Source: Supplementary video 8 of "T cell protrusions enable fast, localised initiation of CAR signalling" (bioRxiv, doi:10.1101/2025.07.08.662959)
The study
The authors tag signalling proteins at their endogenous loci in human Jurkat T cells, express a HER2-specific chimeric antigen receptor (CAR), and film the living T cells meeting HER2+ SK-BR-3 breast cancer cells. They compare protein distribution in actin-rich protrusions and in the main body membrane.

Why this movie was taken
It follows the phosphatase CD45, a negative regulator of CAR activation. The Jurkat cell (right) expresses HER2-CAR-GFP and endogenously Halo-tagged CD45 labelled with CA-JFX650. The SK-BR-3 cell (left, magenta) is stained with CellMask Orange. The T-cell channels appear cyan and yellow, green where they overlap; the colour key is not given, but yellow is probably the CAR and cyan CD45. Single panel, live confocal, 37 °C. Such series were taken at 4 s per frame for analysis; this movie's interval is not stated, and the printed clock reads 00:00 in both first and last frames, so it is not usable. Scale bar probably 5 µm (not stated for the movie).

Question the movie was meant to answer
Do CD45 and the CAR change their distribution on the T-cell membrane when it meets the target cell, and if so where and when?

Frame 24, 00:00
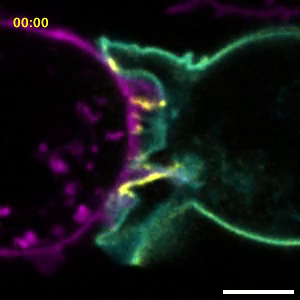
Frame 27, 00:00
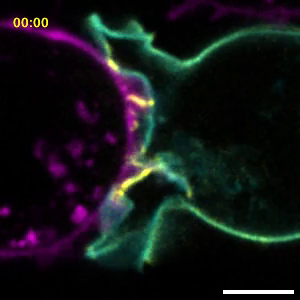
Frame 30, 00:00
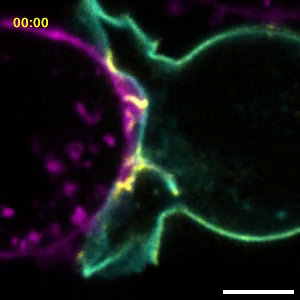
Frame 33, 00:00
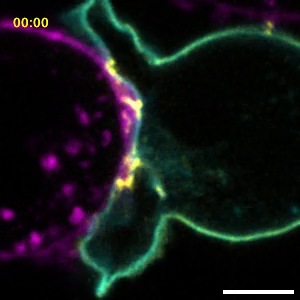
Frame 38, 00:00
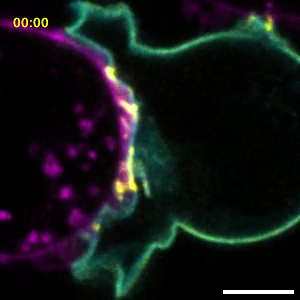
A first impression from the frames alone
A tumour projection seems to indent the T-cell body, and CAR and CD45 are segregated along its length. Frames: a strand of tumour membrane continues from the lower CAR line into a curved fold of T-cell membrane. By frames 27-31 the deepest end is CAR-rich, the stretch just behind it is CD45-bright, and the part nearest the target is CAR-rich again. The deep end dims and recovers but is not lost, and the fold is later pressed against the contact. Inference: HER2 on a tumour projection meets CAR several micrometres behind the front (taking the bar as 5 µm), with tight apposition only at the tip and base. It may be an invasive tumour protrusion, a T-cell invagination or an early trogocytic or endocytic intermediate. This adds signalling-competent surface hidden inside the cell body.

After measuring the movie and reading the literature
Tumour finger may be trapped in T-cell fold
In one engineered T cell flattening against a breast cancer cell, a narrow fold about 3 micrometres deep, carrying faint cancer-cell membrane dye, has the cancer-sensing receptor concentrated at its deep end and its mouth, while the stretch between looks like ordinary T-cell membrane, roughly doubled.

This rests on one fold in one cell; the same thin fold was seen in 0 of 5 other movies. No 3D data, openness test, tumour-encoded marker or signalling reporter exists here, so what the fold contains and does is inferred.

The fold is real. Faint tumour signal fills a pocket between two T-cell protrusions in frames 6-10. At frame 11 a CAR cluster, 3.4 times body level and with CD45 at 0.6 times, forms on the body membrane facing it. A ring of T-cell membrane surrounds the site, and by frame 27 the pocket is a thin curved line 2.9-3.75 um long. It shortens to about 1.1 um by frame 40 as the contact flattens.

Is tumour membrane inside? After subtracting false magenta estimated from T-cell membrane alone, the outer two-thirds of the fold keeps a mean excess of 12-27 units against a scatter of 3.5, in 11 of 11 frames. The flanks have almost none. But in 7 of those frames the weakest pixel lies within the T-cell-only range, and some pixels clip in frames 29-33. A continuous tumour strand is not shown, and transferred dye or a torn-off fragment remains possible.

The receptor pattern needs correcting. It holds in 8 of 11 frames measured (27-34), then is lost. At the deep end CAR is 3.4-4.7 times body level while CD45 is 1.0-1.9 times, so CD45 is low only relative to CAR. The bright middle has more of both labels: CD45 2.3-3.1 times, CAR 2.2-2.6 times in frames 27-30. Two T-cell membranes lying together would do this, although by frames 38-40 the CD45 peak is only 1.1-1.2 times. The deep CAR dips at frames 35-36 and rises at 37, which focus could cause. The frame 27 tip is not clearly the frame 11 cluster.

I favour a collapsing pocket that traps a tumour finger (about 0.6). The cause is untested: the fold forms as the T cell spreads, and tumour invasion, endocytosis and trogocytosis are not shown. Movies 3 and 9 show tumour wedges or a pocket pressed into the T cell, 2 of 5.

The paper already states that SK-BR-3 projections gather CAR and that interdigitations persist during flattening. Figure 5A shows this very cell, with a remnant of the fold, without comment. The journal version repeats this, and earlier EM describes interdigitated synapses that flatten. What is left as new is one cell's fold depth, sequence and two-ended CAR pattern: a new case of a known kind, of modest interest.

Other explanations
(1) T-cell fold or edge-on lobe without tumour membrane, magenta from bleed or unmixing error: about 0.1. Mean excess is 3.3-7.7 times the T-only residual SD, but the brightest fold pixels exceed most control pixels, the video is compressed 8-bit, and some tip pixels clip.
(2) T-cell fold carrying transferred CellMask dye or a torn-off tumour fragment (early trogocytosis): about 0.15. The fold stays attached and no separate magenta vesicle is seen by f40; not excluded, as no tumour-encoded marker exists.
(3) CAR-rich end is an endosome or an out-of-plane contact: about 0.15. Its abrupt appearance at f27 in a new place and the f35-36 dip favour this; its staying at the end of the line through f40 does not.
(4) Actively invading tumour protrusion: a variant of the main reading. Magenta haze precedes CAR clustering, but later deepening coincides with T-cell spreading. Cause untested.
(5) True CD45 concentration in the middle: disfavoured in f27-30, since CAR rises almost equally.

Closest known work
NEAREST, opened: PMC12265740 / 10.1101/2025.07.08.662959 (source, by DOI) and its EMBO J version PMC13187322 (by keyword). Same: target projections trigger CAR clustering, interdigitations persist in flattening, CD45 excluded at CAR contacts. What is left as new: depth, closing sequence and two-ended CAR pattern of one inward fold in one cell. In the EMBO J version 'invaginat', 'indent', 'trogocyt' and 'engulf' returned no passage; whole paper not read.
PMC3936284 (opened by keyword): EM of early CTL-target synapses with many interdigitations, contact at tips of projections, flattening later. Differs: projections described come from the CTL; fixed; no CAR or CD45.
PMC9963302 (abstract only): trans-endocytosis of pMHC-TCR from the APC; a possible later fate, different scale and mechanism.
PMC5821895, PMC10036606, PMC8222282 (abstracts only): CD45 segregation or exclusion at T-cell microvilli, not target protrusions.
PMC6167458 (review, abstract only): background.

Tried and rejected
CD45 enrichment in the middle of the fold: not supported in f27-30, because CAR rises about as much. Continuity of the f11 CAR cluster with the f27 tip: not supported. Magenta as bleed-through: regression on T-only pixels leaves a mean excess but not an unbroken one. Pattern lasting to f40: rejected, it is gone in f36, 38 and 40. A CAR-rich vesicle control was dropped because clipped green inflates unmixed magenta. First script failed on an import. Searches for tumour projections invaginating T cells returned mostly neuronal synapse papers.

